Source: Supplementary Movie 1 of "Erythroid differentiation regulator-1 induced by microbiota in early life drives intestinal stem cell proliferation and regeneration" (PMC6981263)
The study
The authors study erythroid differentiation regulator-1 (Erdr1), a soluble factor, in the mouse intestine. Among other tests, they add recombinant Erdr1 to intestinal epithelial cells in culture and examine what it does.

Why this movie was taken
It is the time-lapse of the scratch-wound assay on Mode-K cells, a mouse small intestinal epithelial line. Cells were grown to confluence in a 24-well plate, given fresh medium with or without Erdr1 (1 µg/mL) six hours before wounding, then scratched with a P200 pipette tip. Two fields are side by side: left, labelled Control; right, labelled rErdr1 (recombinant Erdr1). The labels are not present in the first frame. The images are greyscale, and no fluorescent marker is described. Filming was on an EVOS FL Auto system with an on-stage incubator at 37 °C, 5% CO2. The related figure covers 36 h of culture; the movie's own duration, frame interval and scale are not given, and no clock or scale bar is visible in the first and last frames.

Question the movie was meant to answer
What happens to the scratch over time, and does it differ between cells with and without added Erdr1?

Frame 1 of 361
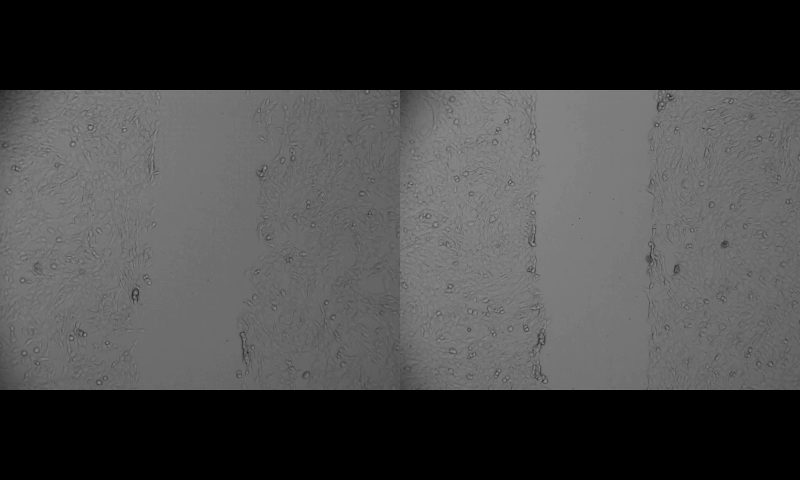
Mode-K cells, a mouse small-intestinal epithelial line, have just lost a strip of their confluent sheet, and the cells on both banks now face open substrate. In other epithelia, losing neighbours on one side frees edge cells from contact restraint: Rac-driven actin assembly pushes out lamellipodia, new integrin adhesions give traction, and followers are drawn along through cell junctions. Intestinal lining reseals small injuries this way (restitution), with proliferation adding cells over later hours. The experiment asks whether soluble Erdr1, given six hours before wounding, changes how the sheet closes the gap. Closure alone will not separate migration from division.

Both sheets are still at the starting state. Elongated, tightly packed cells fill each bank, and the gaps are essentially cell-free, with no clear protrusions or cells crossing. Dark, bunched material along the margins, most continuous in the rErdr1 field, is probably cells peeled or crushed by the tip. Scattered round, refractile cells could be dividing, dying or loosely attached; without a marker I cannot tell which. The rErdr1 wound is slightly wider and straighter-edged than the control's more ragged one, so treated cells start with no head start, and closure should be judged against each field's own initial width.

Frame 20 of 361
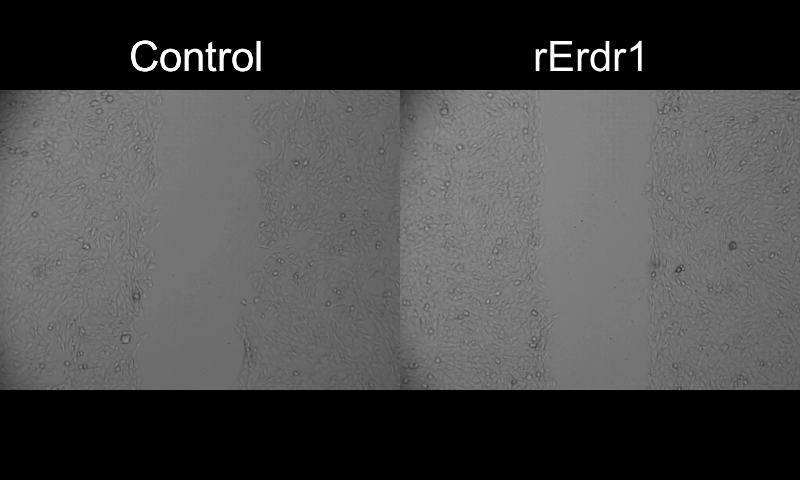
The wounded sheets are mostly reorganising their damaged edges; they have not yet started clear closure. Along the rErdr1 margins, and at the control's lower wound edge, the dark bunched ridges gradually fade and flatten in place. This suggests that many were living cells rolled up or retracted by the tip and are now respreading, which amends my reading of them as mainly peeled or crushed cells, although some loss of dead material could contribute. Respreading would rebuild integrin adhesions and actin before edge cells can pull forward.

Both gaps remain open and nearly as wide as at the start. Treated cells edge inward slightly at a few places, mainly low on one bank, too little to call a treatment effect. Behind the edges, round cells, some paired, appear and disappear in both sheets. Some are probably dividing, but drifting or dying cells could look similar. If the movie spans the full 36 h, this interval is about two hours, consistent with an early lag.

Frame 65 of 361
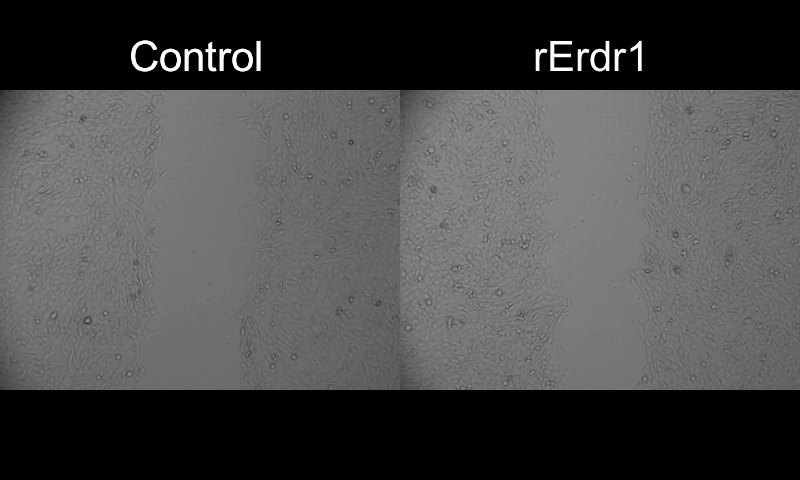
Erdr1-treated cells have moved from edge repair to migration, while control cells have barely left the lag. Both treated banks advance, narrowing their gap by roughly a fifth. The small advance low on one bank, which I thought too slight to interpret, has grown into a broad bulge, with tapered cells pointing into the gap. On the opposite bank the former dark ridge has loosened into an uneven front with a few cells ahead of it. Control margins shift only slightly, with a few cells reaching inward, so the treated wound, initially wider, is now about as narrow as the control's or narrower.

The front stays mostly continuous with the sheet, suggesting collective crawling, probably driven by Rac-dependent protrusion and adhesion turnover. Erdr1 may shorten the lag or raise motility, but one field per condition cannot prove either. Round cells and pairs keep appearing and vanishing in both sheets, so division may add pressure from behind, but it does not obviously explain the difference.

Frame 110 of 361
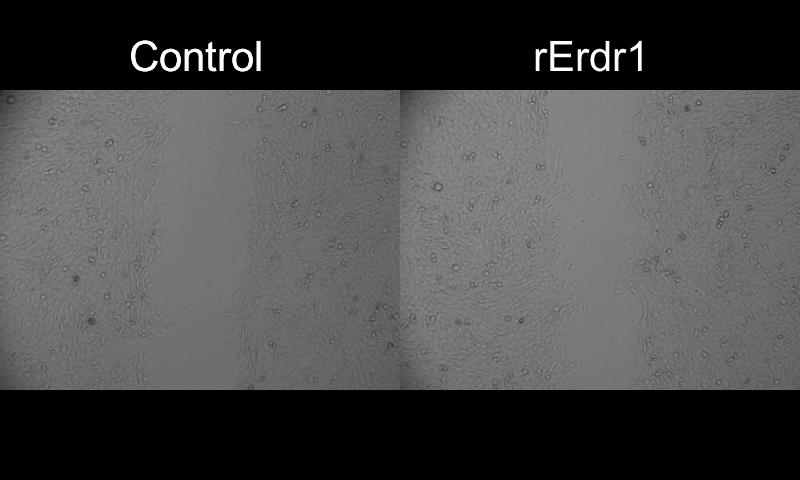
Control cells have now left the lag and joined the migration, but Erdr1-treated cells keep their lead. Treated banks advance steadily and close about another fifth of the starting gap, against about a tenth for control. Closure is uneven. The treated bulge now faces a small group of cells leading out from the opposite bank, leaving the narrowest bridgeable distance there. Near the top of the bulging bank, cells lying parallel to the margin have hardly moved. This fits traction being productive where edge cells polarise across the gap, perhaps with leader cells pulling followers through junctions.

Control cells point inward at only a few sites, and their last dark marginal ridge has now faded, so delayed edge repair may partly explain their late start.

Most round cells and pairs come and go quickly behind both fronts, as dividing cells would, in similar numbers in the two sheets. One unusually large control cell, already rounded at the start, stays round for most of the interval (about three hours if the movie spans 36 h, long for mitosis), then collapses into a dark granular clump. This fits death, perhaps after a failed division. Similar rounding in both sheets leaves faster migration the likelier source of the difference.

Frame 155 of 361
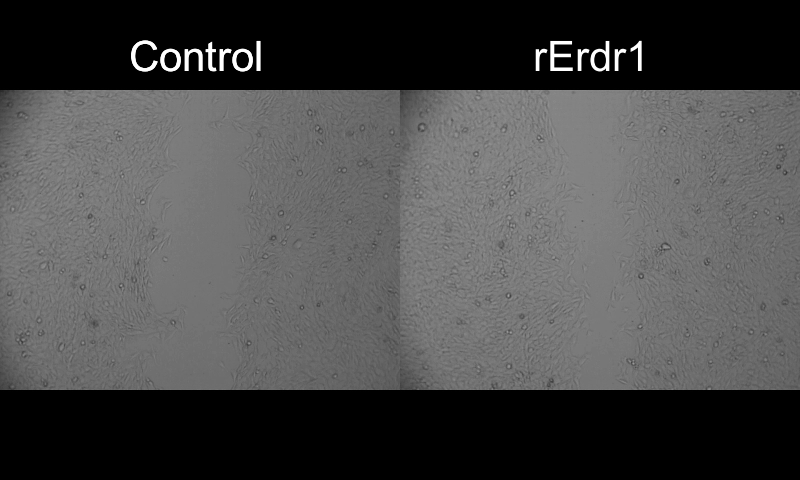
Erdr1-treated cells are still closing their wound faster, by roughly another sixth of the starting gap, but control cells are now moving steadily too and close about an eighth. The treated bulge keeps advancing as a packed front, consistent with collective crawling. Opposite it, two leading cells break away from their bank and stretch end to end along the gap, pulling apart lengthwise and making little headway across it. My suggestion that leaders pull followers therefore looks weaker here: these cells have probably lost firm junctional contact and, with it, directional guidance. Just behind them a round cell splits into a pair, so division also feeds this front. The upper margin of the bulging bank, where cells lie parallel to the wound, still lags, and that stretch narrows mainly from the opposite side.

Control cells advance mainly as local fingers: a few reach out from the upper part of one bank, and a tongue lengthens low on the other, with a round cell near its tip. Edge cells there can polarise, but fewer sites do so. The collapsed control cell remains as a dark clump, which supports death. In the treated sheet an unusually large flat cell, far from the wound, rounds up and stays round.

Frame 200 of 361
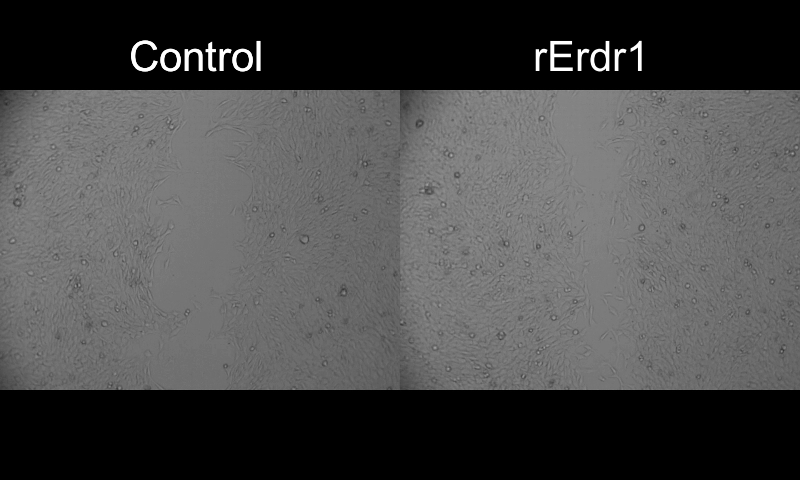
The treated sheet is now approaching bridging, with a little under a third of its starting gap open, while control cells keep the steady pace of the last interval and still have more than half open. The treated bulge has slowed, and most of the narrowing beside it now comes from the opposite bank, whose loose, tapered cells spread into the remaining strip. The separated cells I thought had stalled now look like part of this loose front. One of them rounds up inside the gap and splits into two daughters that respread there, so the strip is filled by division of front cells as well as by individual crawling and packed advance. The upper gap stays wider.

Control cells still close the gap by fingers. The low tongue now faces a broad advance from the other bank, making one narrow neck, and long, curved cells reach in near the top. Between these sites the gap narrows more slowly, so productive polarisation remains patchy. Their delayed but steady gains suggest that Erdr1 advances and speeds a response that untreated cells can also make.

Transient round cells continue in both sheets. An unusually large control cell behind the front also rounds up and stays round without dividing into two clear daughters.

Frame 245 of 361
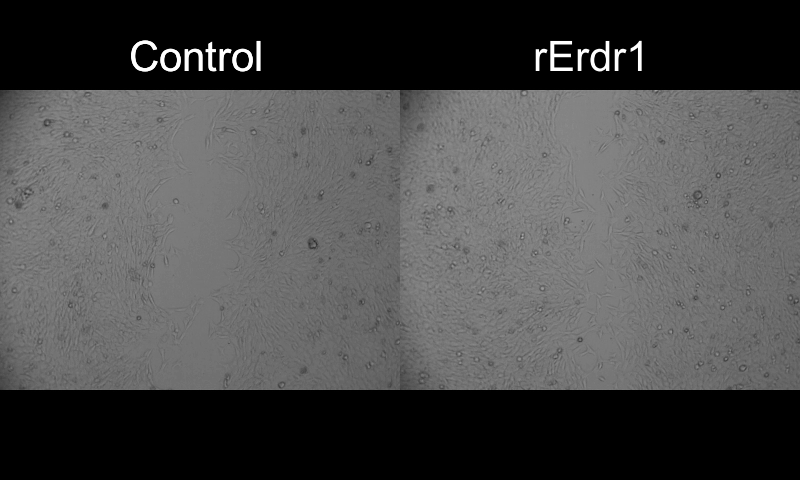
Erdr1-treated cells are beginning to bridge their wound. Tapered cells now occupy much of the remaining strip along its middle and lower parts, bringing the banks into near-contact at several points, though I cannot resolve new junctions. Most of the gain again comes from the looser bank, where cells behind the front lie elongated toward the gap, consistent with crawling that extends into the sheet. The upper gap stays open, so even treated edges respond unevenly.

Control cells close about as much new ground as treated cells in this interval, because treated cells are running out of gap. Their fingers lengthen: the low neck is almost bridged and upper cells reach far across, leaving a broad cell-free pocket between them. This again looks like the same response running later and more patchily.

Unusually large flat cells are failing in both sheets. Well behind the treated front one rounds up in place and stays round with small fragments around it. The large control cell that rounded earlier flattens again without clear daughters, and a large cell at that place rounds up once more at the end; this would fit an abandoned mitosis in a polyploid cell. An older rounded cell in the treated sheet fades to a granular patch. Neither pattern is specific to Erdr1.

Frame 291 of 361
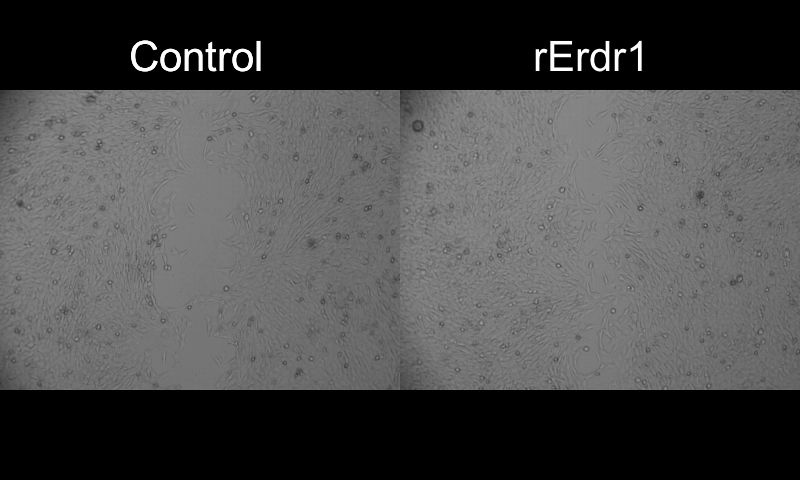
Erdr1-treated cells are turning scattered contacts into bridges. Tapered cells now span much of the middle and lower strip, and near the bottom they curve around a small cell-free pocket. The upper treated gap narrows but stays open. With little free space left, contact between opposing cells probably begins to limit forward crawling, though sealed junctions cannot be resolved.

Control cells join across the low neck only sparsely, and the broad pocket above it shrinks little. Long cells lie along its upper rim rather than pointing inward, which may explain the slow advance there. Behind the neck, cells align in streams fanning toward it, so directional order reaches deep into the control sheet too, probably through junctional pulling.

The large rounded cells in both sheets lose their sharp outlines and collapse into granular clumps, treated first, as expected of dying cells. Far from the treated wound another very large cell rounds up, beside the remains of an earlier one. Small round cells now become more numerous in the control sheet, and in both sheets more of them stay in place for an hour or more on a 36 h timescale, instead of flattening as daughters. Division probably continues, but a growing share of these cells may be dying, arrested or pushed out of the sheet.

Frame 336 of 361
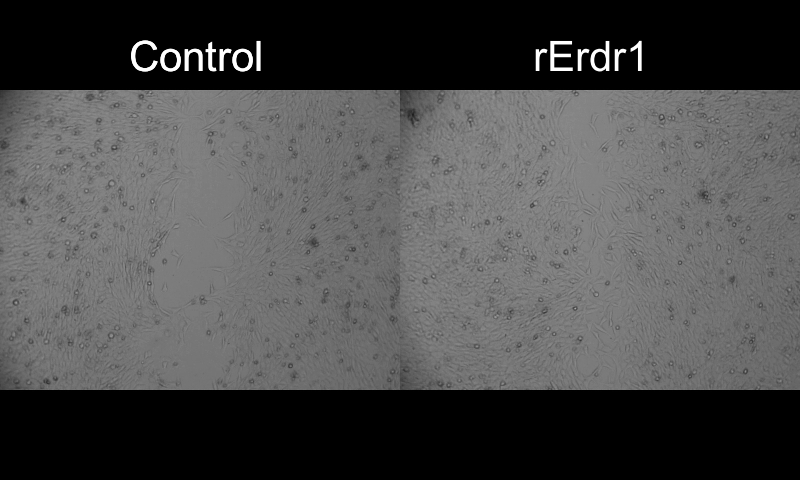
Erdr1-treated cells are consolidating their bridges into a loose sheet. The middle and lower strip is now crossed almost throughout, though more sparsely than the banks. The small cell-free pocket near the bottom persists, ringed by curved cells lying along its rim; like other margins with parallel cells, it barely closes. The cells have probably reconnected the sides before restoring confluent density; whether a sealed epithelium has formed cannot be judged here. The upper treated gap narrows only modestly, so it remains the slow segment.

Control cells still gain a little: a few enter the broad pocket and its rim creeps inward, but it stays largely empty, and the low neck remains thinly populated. Their response is still patchy and behind.

The very large rounded cell far from the treated wound holds its shape for most of the interval, then abruptly collapses into a dark granular clump. This repeats the earlier collapses in both sheets and fits death of a swollen cell, perhaps after failed mitosis. Small round cells increase clearly in both sheets, but new ones appear no faster than early in the movie; they last longer. The build-up therefore points to cells that fail to respread, by death, arrest or extrusion, more than to faster division.

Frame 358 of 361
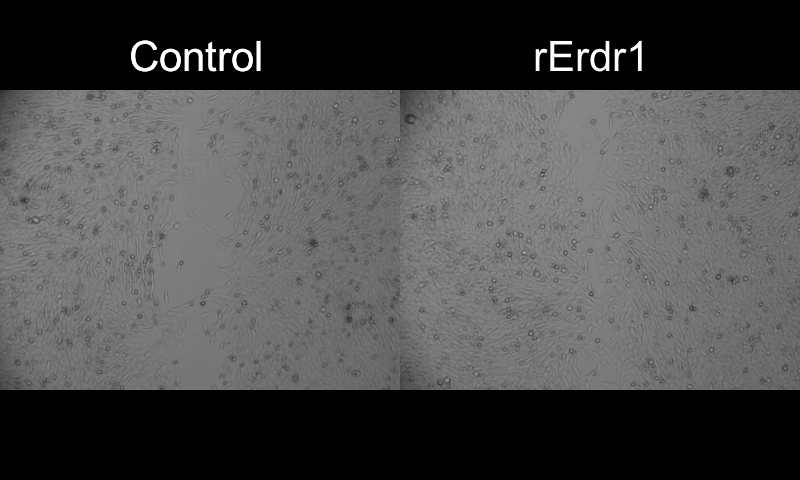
Erdr1-treated cells are now mainly filling in the bridges they have built. The middle and lower strip gains a few cells, while the slow upper gap narrows only slightly and the small pocket near the bottom stays clear. Control cells creep into the rim of their broad pocket, which remains open. Near the end less than a tenth of the treated gap is clear, against about a third of the control gap, although the two started at similar widths; one field per condition still cannot establish the effect or its mechanism.

Beside the upper treated gap, a round cell gives way to a closely apposed pair that then flattens into the sheet, as expected of mitosis followed by daughter respreading. Division thus probably adds cells right at the margin. Other round cells, still increasing in both sheets, often stay put, so many are probably not dividing, and they do not explain the treated lead.

The treated clump far from the wound partly rounds up again into a compact body, so its earlier collapse was not necessarily final; blebbing or abnormal mitosis could explain it. New dark, clumped bodies appear in both sheets, again giving no sign of Erdr1-specific death.

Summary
Wounding frees edge Mode-K cells from neighbours on one side. In other epithelia, this triggers lamellipodia, new adhesions and junction-coupled crawling. No clock is shown; if the movie spans 36 h, each frame is about 6 min. Each image is repeated over three or four frames, so true sampling would be about 22 min and a normal mitosis would fill only a few images.

By frame 20 (about 2 h), both sheets were mainly respreading their damaged margins. By frame 65 (about 6.5 h), Erdr1-treated cells were advancing on both banks while control cells had barely moved. Control cells joined by frame 110 (about 11 h), mainly as local fingers, and then kept a steady pace to frame 245. Treated cells lost half their gap by about frame 140, control cells only by about frame 220. By frame 200 (about 20 h), a little under a third of the treated gap was open against more than half of the control gap: one treated bank had advanced as a packed bulge, the other as loose, tapered cells, some dividing within the gap. Treated bridges spread from frame 245 to 336 (about 24–33 h), then filled in. At frame 358, the upper treated gap and a small pocket near the bottom remained clear, and control cells had joined only sparsely across a low neck, below a broad pocket. Division added cells in both sheets, but from about frame 245 round cells also accumulated because more of them failed to respread.

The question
Both scratches narrow, and the treated one narrows earlier and further; at their steadiest, treated cells close the gap about 1.5 times as fast as control. The two gaps start at similar average widths, the treated one if anything slightly wider. Frame 1 shows the starting widths, frame 65 the early treated lead, frame 200 near-bridging against a still-wide control, and frames 291 and 358 treated bridges against the persistent control pocket. At frame 358 less than a tenth of the treated gap is clear, against about a third of the control gap, so neither wound has fully closed.

The movie answers clearly for these two fields, but only partly for Erdr1 in general: there is one field per condition and no replicate. Early directed advance, with similar numbers of round cells in the two sheets, favours earlier and faster migration, but division was not blocked. Sealed junctions and barrier function cannot be judged.

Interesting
1. Closure is uneven within each sheet. Margins with cells lying parallel to the wound, such as the upper treated gap, the small treated pocket and the control pocket's rim, lag behind those with inward-pointing cells. Edge polarity may limit closure; alternatively, slow margins may leave cells parallel. Moderately sure. Test by tracking orientation and speed, with traction-force imaging and Rac or Rho inhibition.

2. Treated banks use two modes: a packed front and loose, partly separated cells. Junctional strength may vary locally, or Erdr1 may loosen contacts; control cells also scatter, so an Erdr1-specific effect is uncertain. Test with E-cadherin and ZO-1 imaging across replicate wounds and Erdr1 doses.

3. Round cells become two to three times more numerous in both sheets from frame 245 to 358. New ones appear no faster than early on; they persist, about half staying in place for four images or more against about one in seven early. Death, arrest or extrusion is therefore likelier than faster division. Erdr1 is reported to increase death in dense lymphoma cultures [PMC7178175], but treated cells show no excess here. Unusually large flat cells in both sheets round up for hours; one flattens without clear daughters before a large cell rounds again there, and several collapse, suggesting failed mitosis of polyploid cells. The accumulation is clear, its cause unsure. Test with a histone reporter, a caspase dye, EdU, and mitomycin C to see whether the treated lead survives without division.

